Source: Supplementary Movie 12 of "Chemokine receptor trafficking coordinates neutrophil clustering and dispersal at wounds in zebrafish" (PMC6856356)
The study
The authors cut the ventral fin of living, anaesthetised zebrafish larvae 3 days after fertilization, near the caudal hematopoietic tissue where neutrophils are produced, film the neutrophils, and test what the chemokine receptors Cxcr1 and Cxcr2 and their C-terminal tails do.

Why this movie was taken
It compares three versions of Cxcr2 put back into neutrophils of cxcr2 knockout larvae under the lyz promoter. Left: normal Cxcr2. Middle: Cxcr2-ala, C-terminal serines replaced by alanines. Right: Cxcr2-chim, C-terminus replaced by that of Cxcr1. Each panel is a different larva. Green is neutrophil GFP (mpx:GFP) together with sfGFP on the receptor, in one channel. Confocal imaging, one frame every 30 s, 121 frames (about 60 min). The panels start 25, 15 and 15 min after wounding, left to right; no clock is printed. W = wound. Scale bar 25 µm.

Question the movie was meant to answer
How do neutrophils move and distribute around the wound over time, and does this differ between the three receptor versions?

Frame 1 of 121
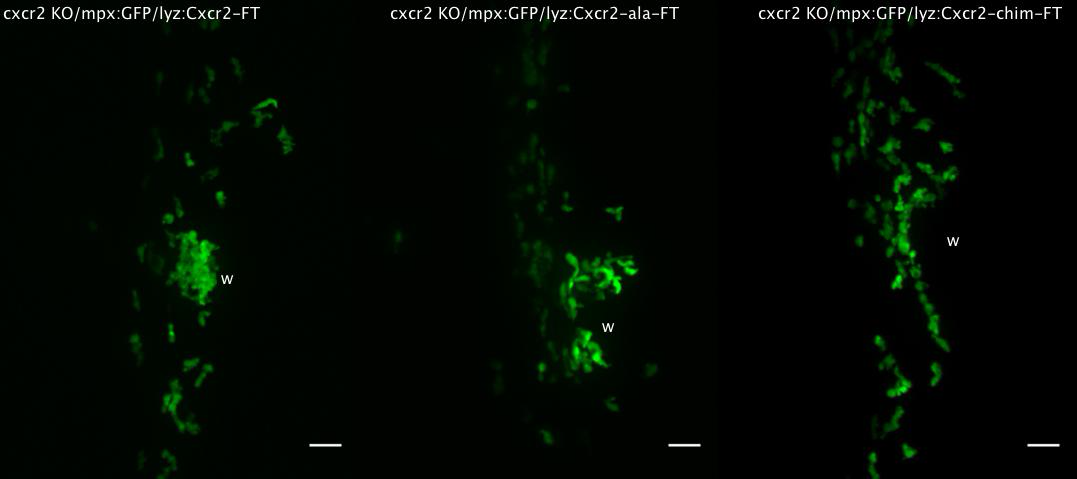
Neutrophils have already left the caudal hematopoietic tissue and reached the cut ventral fin in all three larvae, so the movie opens with recruitment under way. Damaged tissue normally releases attractants, including Cxcl8-family chemokines, which neutrophils read through the G-protein-coupled receptors Cxcr1 and Cxcr2; arriving cells can also attract others and build a cluster, which must later break up. In chemokine receptors generally, C-terminal serines are phosphorylated after activation, allowing arrestin binding, desensitization and internalization. Replacing these serines or swapping the tail therefore asks whether receptor shut-off and trafficking govern gathering and dispersal.

With normal Cxcr2, neutrophils are packed into one dense cluster beside the wound, their outlines merging, while others remain scattered along the tissue. Cxcr2-ala neutrophils form two looser groups flanking the wound, with many elongated or bent cells that suggest active migration. Cxcr2-chim neutrophils line up along what is probably the wound margin, and many others are spread through the adjacent tissue, without a comparable compact cluster.

These differences cannot yet be assigned to the receptors: the normal-Cxcr2 larva is 10 minutes further into its response, and wounds and cell numbers vary between animals. Because mpx:GFP and receptor sfGFP share a channel, brightness does not reveal receptor location.

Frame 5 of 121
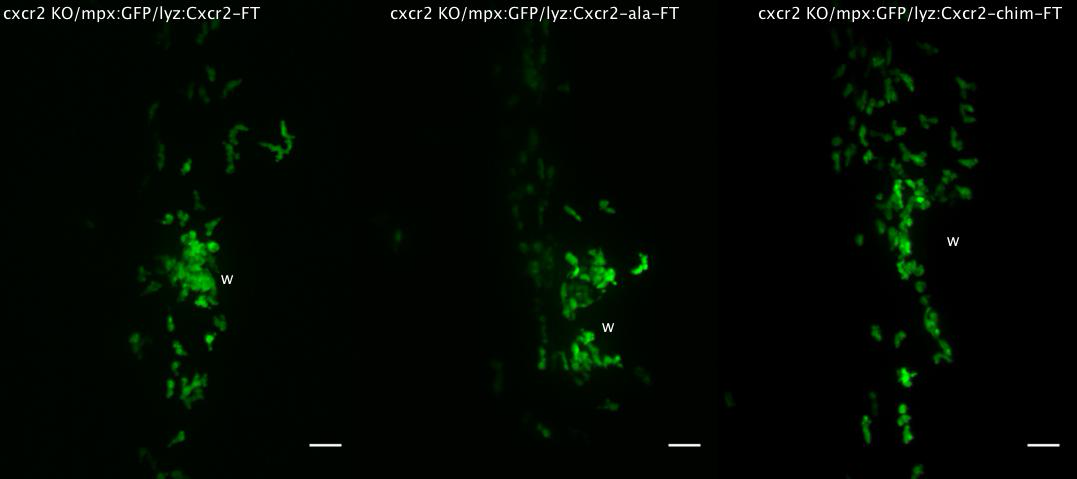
Neutrophils are crawling and rearranging at all three wounds, changing shape from one 30-second frame to the next as amoeboid cells do when actin-driven fronts extend and actomyosin retracts the rear. In the two minutes covered, neutrophils with normal Cxcr2 close in on their cluster: a cell from one side reaches its edge, one on the other side crawls about 27 µm toward it, and a group follows more slowly. The merged outline loosens into distinguishable cells, and a file at one edge stretches outward and breaks, leaving a cell just outside. Cell-covered area near the wound still rises by about a fifth while it falls farther away, so arrivals outweigh departures and the loosening is probably reshuffling; individual paths through the crowd cannot be followed.

Cxcr2-ala neutrophils keep their two groups; one strongly bent cell separates from the outer edge of one group, while the other group spreads out. Motility is therefore not lost without the tail serines.

Among Cxcr2-chim neutrophils, several rounded cells in the row along the margin barely move, while a cell beyond its far end crawls up to join it. Other cells bunch at the opposite end, so the row is a mixture of lingering and mobile cells.

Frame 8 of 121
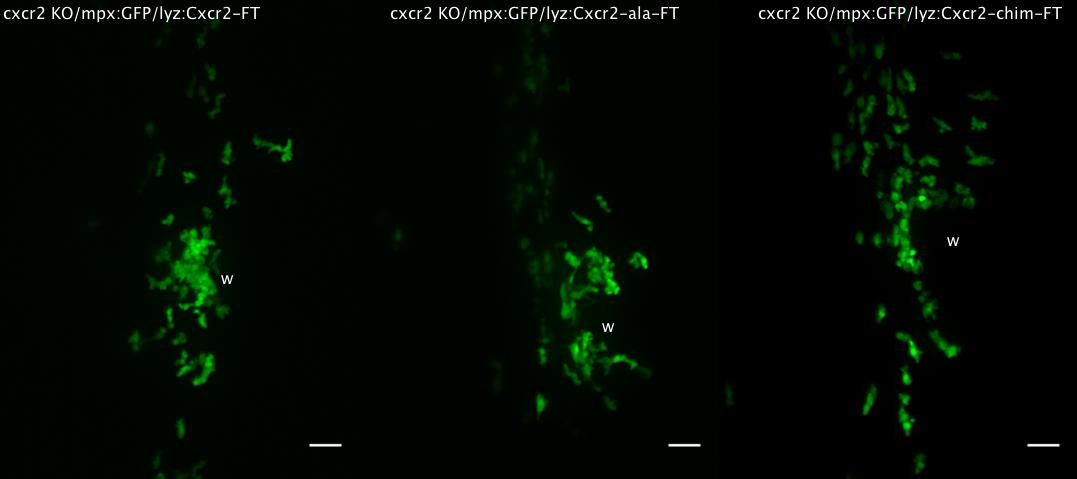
Neutrophils with normal Cxcr2 are still being drawn toward the cluster, which persists beside the wound as a crowded core. On one side of it, a neutrophil stretches out and crawls to the core's edge within 90 seconds; on the other, an elongated profile resolves into two cells, one now nearer the core. Recruitment and rearrangement explain these movements best, perhaps with clustered cells or damaged tissue still supplying attractant. A branched profile farther out is two neutrophils that met shortly before; they stay in contact and mostly reshape their protrusions, so not every neutrophil is homing at this moment.

Cxcr2-ala neutrophils keep their two groups. One sends a chain of stretched cells outward, while the bent cell beside the other shortens and stays nearby, so its separation was not sustained departure.

Several Cxcr2-chim neutrophils beyond the wound advance along the tissue toward it, but the marginal row thins and no compact cluster forms. They can therefore migrate; whether they sense or retain the wound signal differently remains open.

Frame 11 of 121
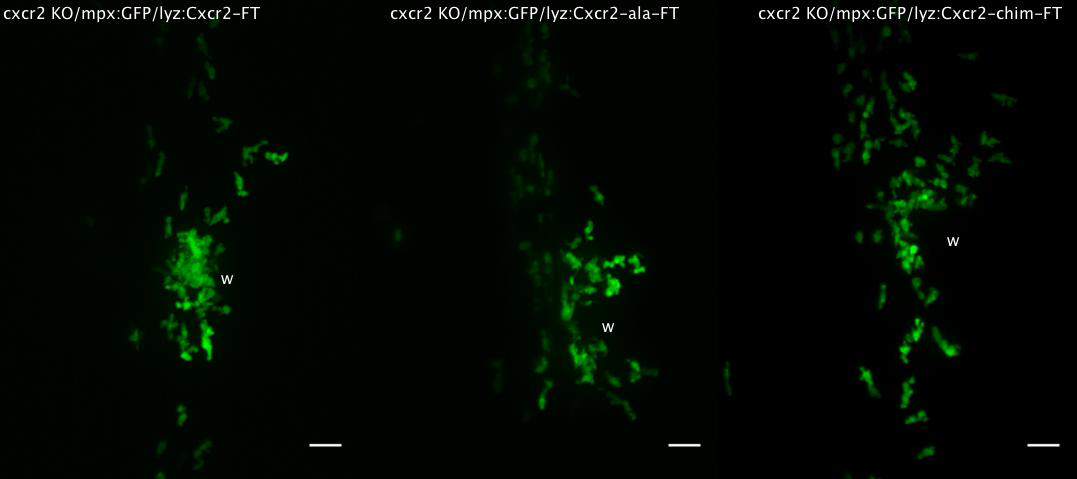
Neutrophils with normal Cxcr2 are converging on the cluster from both directions along the fin, which strengthens the case for continuing recruitment. Two cells on one side advance one behind the other, and the leader nearly reaches the cluster; on the other side, a small group travels about 20 µm toward it in 90 seconds, a typical neutrophil crawling speed. The core stays put while its edge cells rearrange, as expected if wound or neutrophil-derived attractant still holds cells there. Farther out, the two touching neutrophils briefly part.

Cxcr2-ala neutrophils remain motile, but both groups loosen: cells near one side of the wound separate into distinct bodies, and the outward chain at the other breaks into individual cells. This is local spreading, not yet clear departure.

Cxcr2-chim neutrophils approach from both sides and bunch more densely at one corner of the wound. They can therefore probably sense a wound cue, perhaps partly through endogenous Cxcr1, although the gathering stays looser than with normal Cxcr2.

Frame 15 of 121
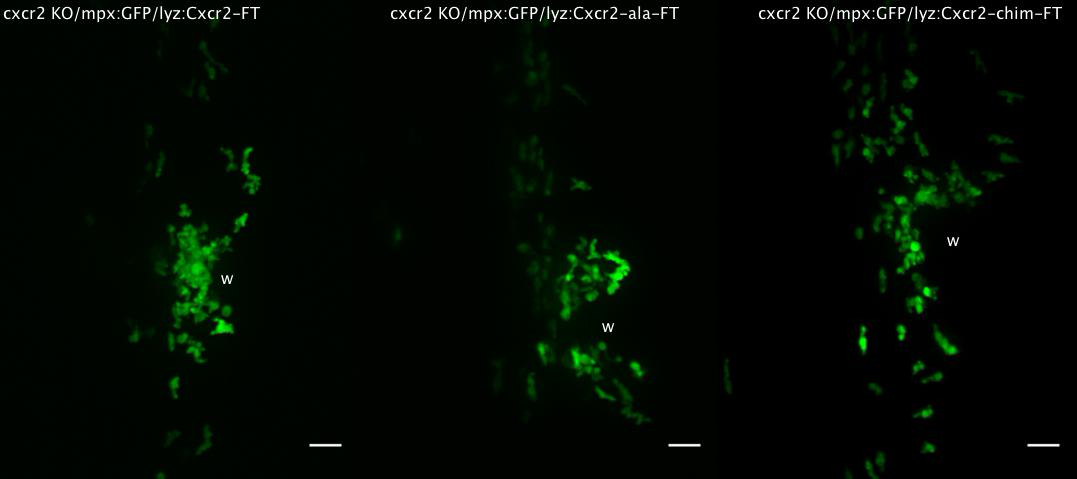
Neutrophils with normal Cxcr2 keep feeding the cluster from both ends. A leading cell crawls about 30 µm toward it in two minutes and almost touches its edge, with others following in a loose file, while a single cell approaches from the opposite side. The core holds its place as its peripheral cells reshuffle, so recruitment still appears to match or exceed departure. The file could reflect a shared gradient, a common tissue path or signals from cells ahead.

Cxcr2-ala neutrophils partly reverse the loosening I described: separate cells in one group gather into a curved band around its outer edge. Stretched cells still extend outward from the other group, and the tissue between the groups clears, so gathering is local rather than converging on one centre.

Cxcr2-chim neutrophils lengthen their band along the wound corner as cells join from the outer fin, and others crawl in from the far side. Directed recruitment is therefore evident, but cells remain spread along the margin rather than piling into one compact core.

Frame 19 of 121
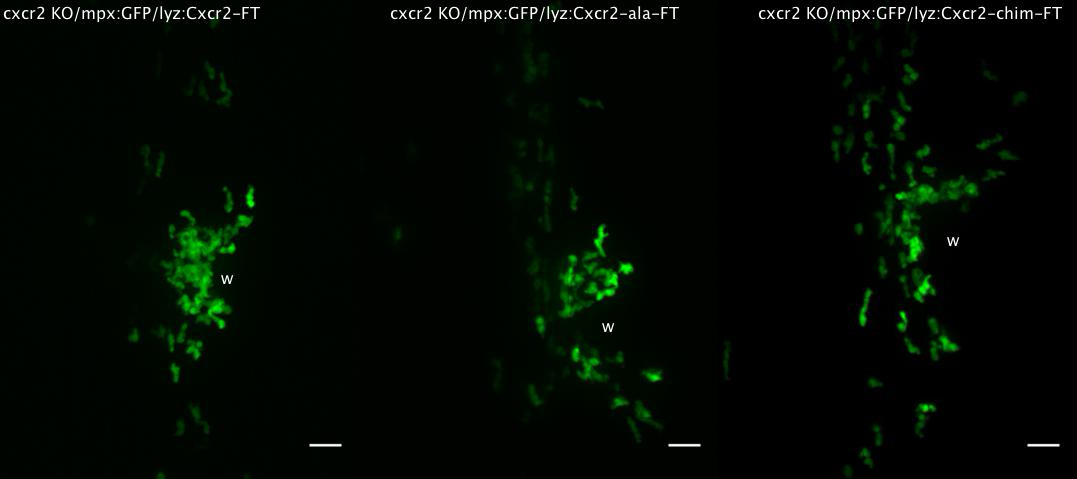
Neutrophils with normal Cxcr2 are now entering the cluster rather than just approaching it. The leader of the file bends into the cluster's edge within a minute, and the next cell covers roughly 30 µm in two minutes to reach the same place, with two more behind. On the opposite side, a bright, spread cell already at the edge lengthens inward and merges with its neighbours. The core persists while its outline shifts, so cells probably still sense attractant there and keep crawling after they arrive.

Cxcr2-ala neutrophils do not hold the curved band I described: it stretches, then breaks, leaving one cell projecting from the group and another at its outer edge. The second group thins as cells spread outward along the fin. Gathering here looks transient, but two minutes cannot show whether retention fails.

Cxcr2-chim neutrophils tighten into a narrow band along one wound edge, while some cells on the far side crawl toward the wound. Recruitment continues, still distributed along the margin.

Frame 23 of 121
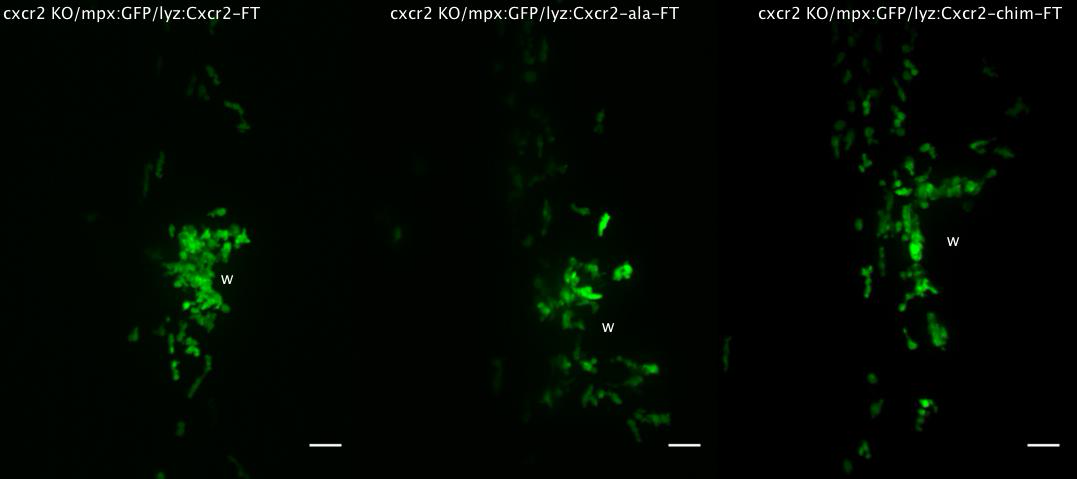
Neutrophils with normal Cxcr2 consolidate around one centre, while the Cxcr2-ala group comes apart. In the normal-Cxcr2 larva, the last bright cells of the file crawl into the cluster and its edge becomes more compact; from the opposite side, a stretched cell covers roughly 30 µm toward it in two minutes. Arrivals therefore still outpace visible departures.

The projecting Cxcr2-ala cell detaches and moves about 10 µm outward, while a cell from the group's outer rim joins the isolated edge cell, opening a gap behind them. Others shift toward the body side, and the second group spreads into thin, stretched cells. This strengthens the case for weak retention, perhaps because unphosphorylated receptors resist shut-off and distort gradient sensing, but a fading or uneven local signal could do the same.

Cxcr2-chim neutrophils keep their marginal band and form a column along the body side of the wound, as an elongated cell beyond it advances about 20 µm. They accumulate along the margin without converging on one core.

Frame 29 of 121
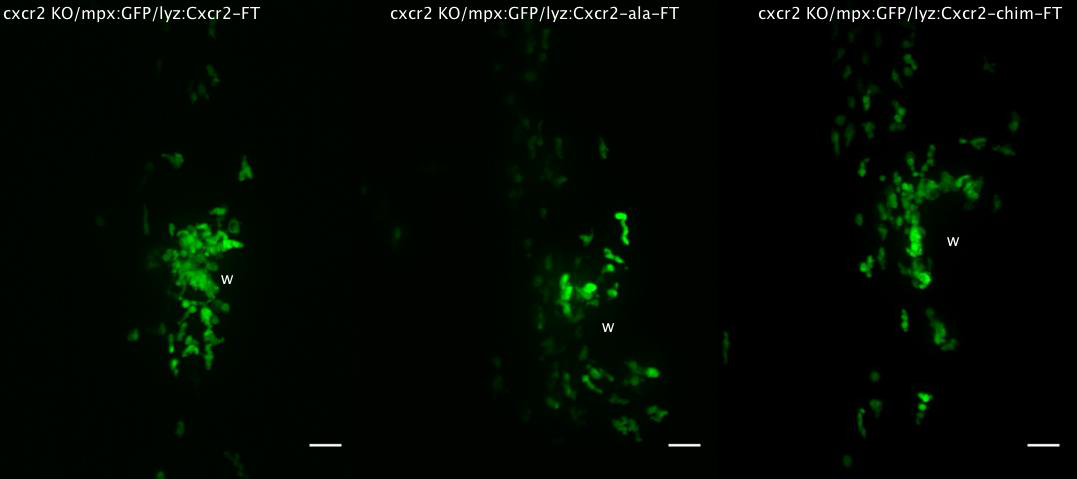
Neutrophils with normal Cxcr2 are being held at the cluster edge as well as recruited to it. One bright cell pushes out past the edge, briefly separates, then returns within about a minute, as if still responding to attractant from the wound or its neighbours. A distant cell moves roughly 40 µm closer in three minutes, and stretched cells on the other side shorten into the cluster's tail. That tail is now looser, so the consolidation I described holds mainly for the core.

The Cxcr2-ala group fragments further: the isolated edge cells split apart, leaving a broken arc, and cells nearer the body form small knots. The detached cell first moves outward, then bends back toward the others, so it has not simply lost guidance. Weak retention or shifting local cues remain possible.

Cxcr2-chim neutrophils join their band and column into a nearly continuous arch around the wound, with one cell advancing about 15 µm toward the column's end. They stay at the margin without piling up at one centre.

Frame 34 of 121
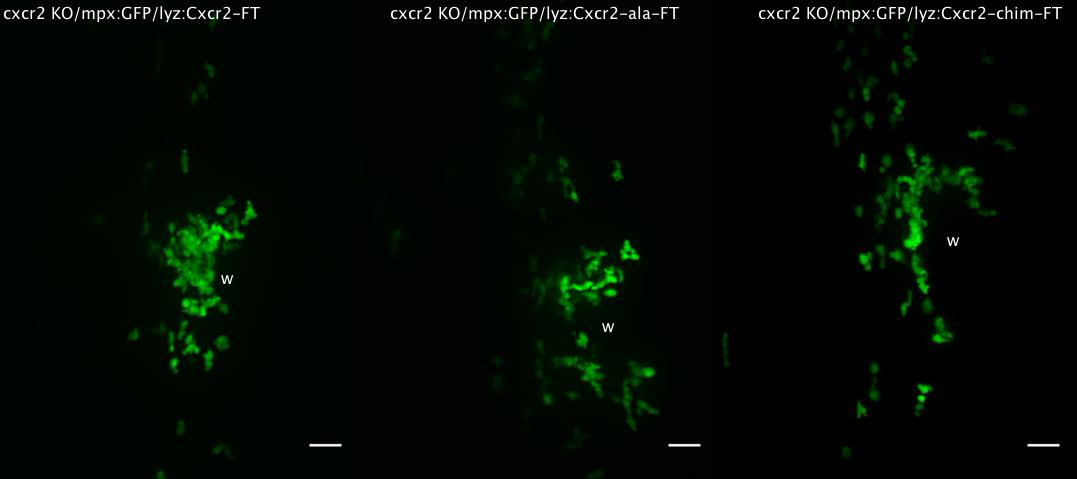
The Cxcr2-ala neutrophils regather rather than continue fragmenting, so the break-up I described was not sustained dispersal. The bright outer cells that had strayed turn back about 15 µm, drawing into a lobed knot, while stretched cells reconnect the scattered arc and inner knots. Two others approach from farther along the fin, yet one leaves the group and crawls about 15 µm across the gap toward the second group, which also clumps. These cells still respond to attractive cues; perhaps unphosphorylated tails make gathering unstable, or competing local sources pull cells between groups.

Neutrophils with normal Cxcr2 hold their core and gain another recruit, which covers roughly 30 µm to reach its edge. Their tail opens a gap, with some cells remaining near the core and others left behind.

Cxcr2-chim neutrophils extend their arch at both ends: cells curl around the outer corner, and the column thins into a file nearly reaching the next cells along the margin. They spread along the wound edge instead of piling up.

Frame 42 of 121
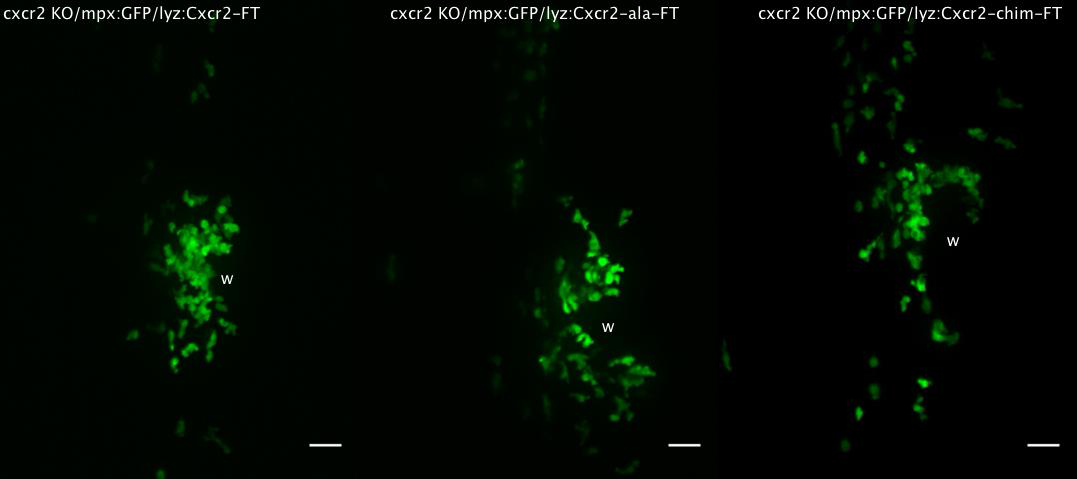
Neutrophils with Cxcr2-ala are still recruited and still trade places between groups. Two from farther along the fin crawl roughly 30 µm toward the wound: one stretches into a chain that links with the group, the other stops just short. The bright knot at the outer edge also draws in. Midway, a file of cells bridges the two groups, then parts, leaving bright cells on the second group's side. The file suggests exchange between groups, perhaps because each is a local attractant source, and argues against a simple failure to gather.

With normal Cxcr2, a neutrophil travels about 30 µm to join the core, the outer projection pulls in and cells fill the gap to the tail. The cluster lengthens along the fin and single cells become easier to distinguish, but net departure is not evident.

Cxcr2-chim neutrophils bunch where the arch meets the body-side column, while the column breaks into separate cells; its extension was therefore not sustained. The curved outer end persists, so cells remain at the margin.

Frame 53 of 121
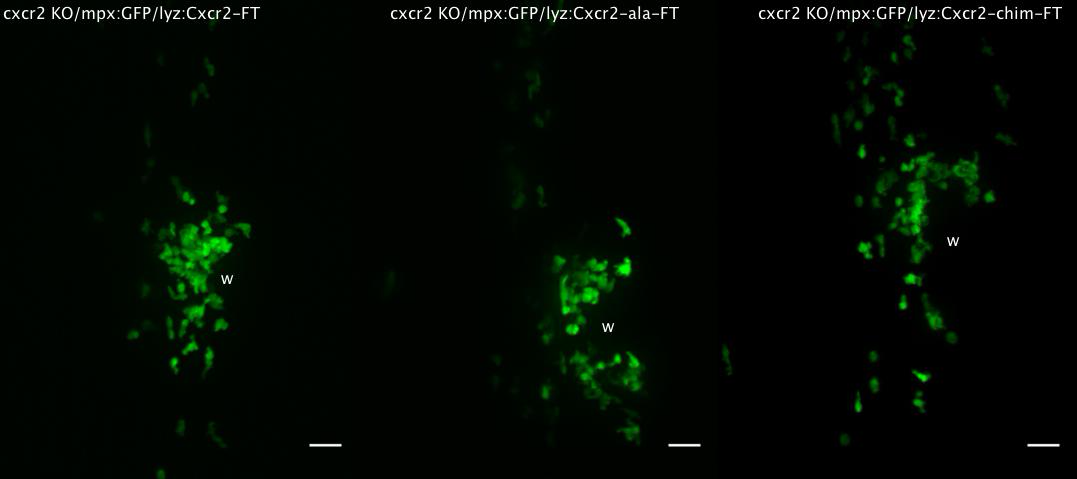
Neutrophils with Cxcr2-ala keep being recruited and exchanging between groups. The chain draws into one group within two minutes, and the cell I said stopped just short also joins. Another newcomer crawls about 45 µm in five minutes toward that group's outer edge. A thin file bridges the two groups again, then breaks, this time leaving cells on the first group's side. Earlier the cells stayed with the second, so exchange shows no fixed direction, as might happen if each group is a competing local source. The second group's outer clump also pulls in and links to inner cells.

With normal Cxcr2, the cluster neither packs down nor disperses. Several tail cells hold their places for more than five minutes, while cells at the outer edge push a short projection about 10 µm farther past the wound. Neutrophils at the same wound therefore differ in how much they move, perhaps because they sense different local signals.

Among Cxcr2-chim neutrophils, an outlying cell stretches and joins the arch, but the arch's curled outer end opens and bunches into a clump. The body-side column persists, so cells still spread along the margin, shuffling without converging on one core.

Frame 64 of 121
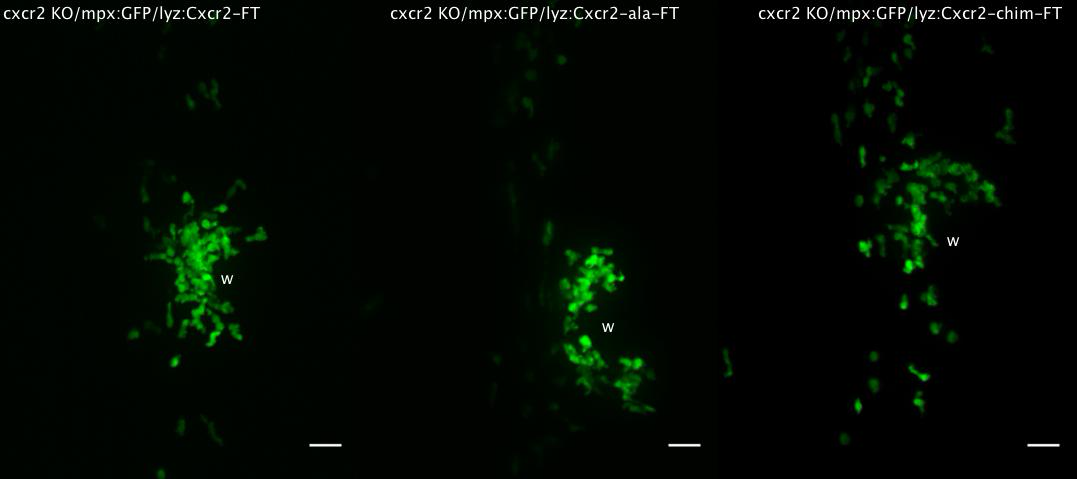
Cxcr2-ala neutrophils gather more tightly while still moving between groups. The outlying bright cells beyond one group's outer edge turn inward and are absorbed within about five minutes. At the other group, the farthest clump moves about 20 µm closer and joins its neighbours. A bright cell leaves the first group's inner end, stretches along the body side of the wound, draws back, then joins the second, so the two now nearly form a C around the wound. Without the tail serines, these cells can still home and be retained; the two centres may reflect wound shape or separate local attractant sources.

Neutrophils with normal Cxcr2 draw most of the tail back to the core, ending its standstill. The cluster broadens slightly rather than lengthening: stretched cells fringe its rim, and one projects about 10 µm farther past the wound. There is no clear net departure.

Cxcr2-chim neutrophils spread the clump at the arch's outer end back into a continuous band. Their column loosens at its lower end, while several distant cells barely move, so accumulation remains marginal.

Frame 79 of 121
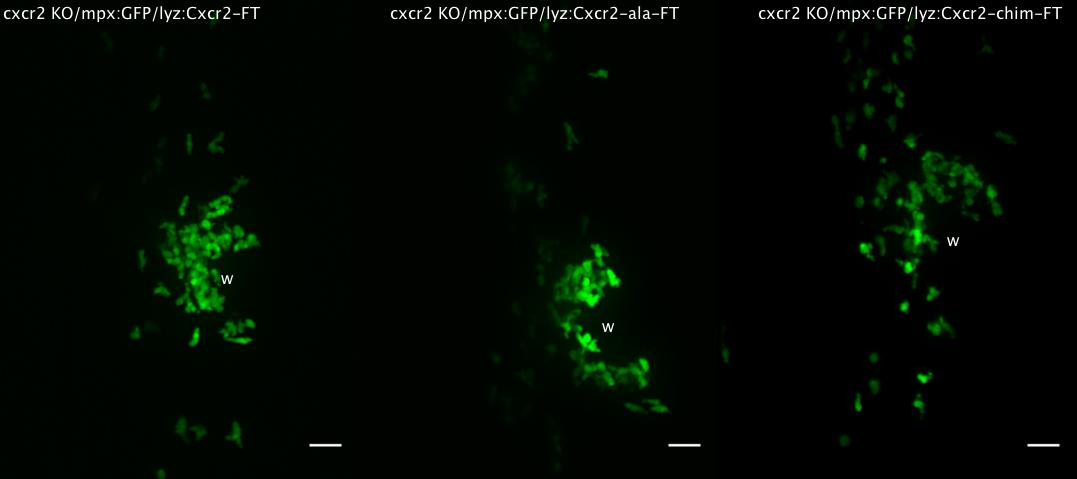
Neutrophils with normal Cxcr2 are still arriving, but the cluster's membership at its edge is turning over. Two cells from farther along the fin crawl about 35 µm toward the core, side by side, with others behind them. Edge cells also reach out along both sides of the wound, the first sign of two arms. The tail that had been drawn back breaks away again, so its attachment fluctuates while the core holds. Lasting dispersal is still not evident.

Cxcr2-ala neutrophils pull one group into a tight, bright knot: a recruit from the body side touches its edge and is absorbed within about two minutes, with another cell following. The C-shape breaks early, then cells from both sides re-form the bridge, again without a fixed direction. This supports two persistent local centres, probably sustained by wound or neutrophil-derived attractant, and shows retention without the tail serines.

Cxcr2-chim neutrophils briefly condense in the column, which then loosens. Their arch opens into a ragged loop as outer cells separate, while many distant cells hardly move. Gathering remains marginal, but in another Cxcr2-chim larva of this study neutrophils pack into one knot, so wound geometry may explain this better than the swapped tail.

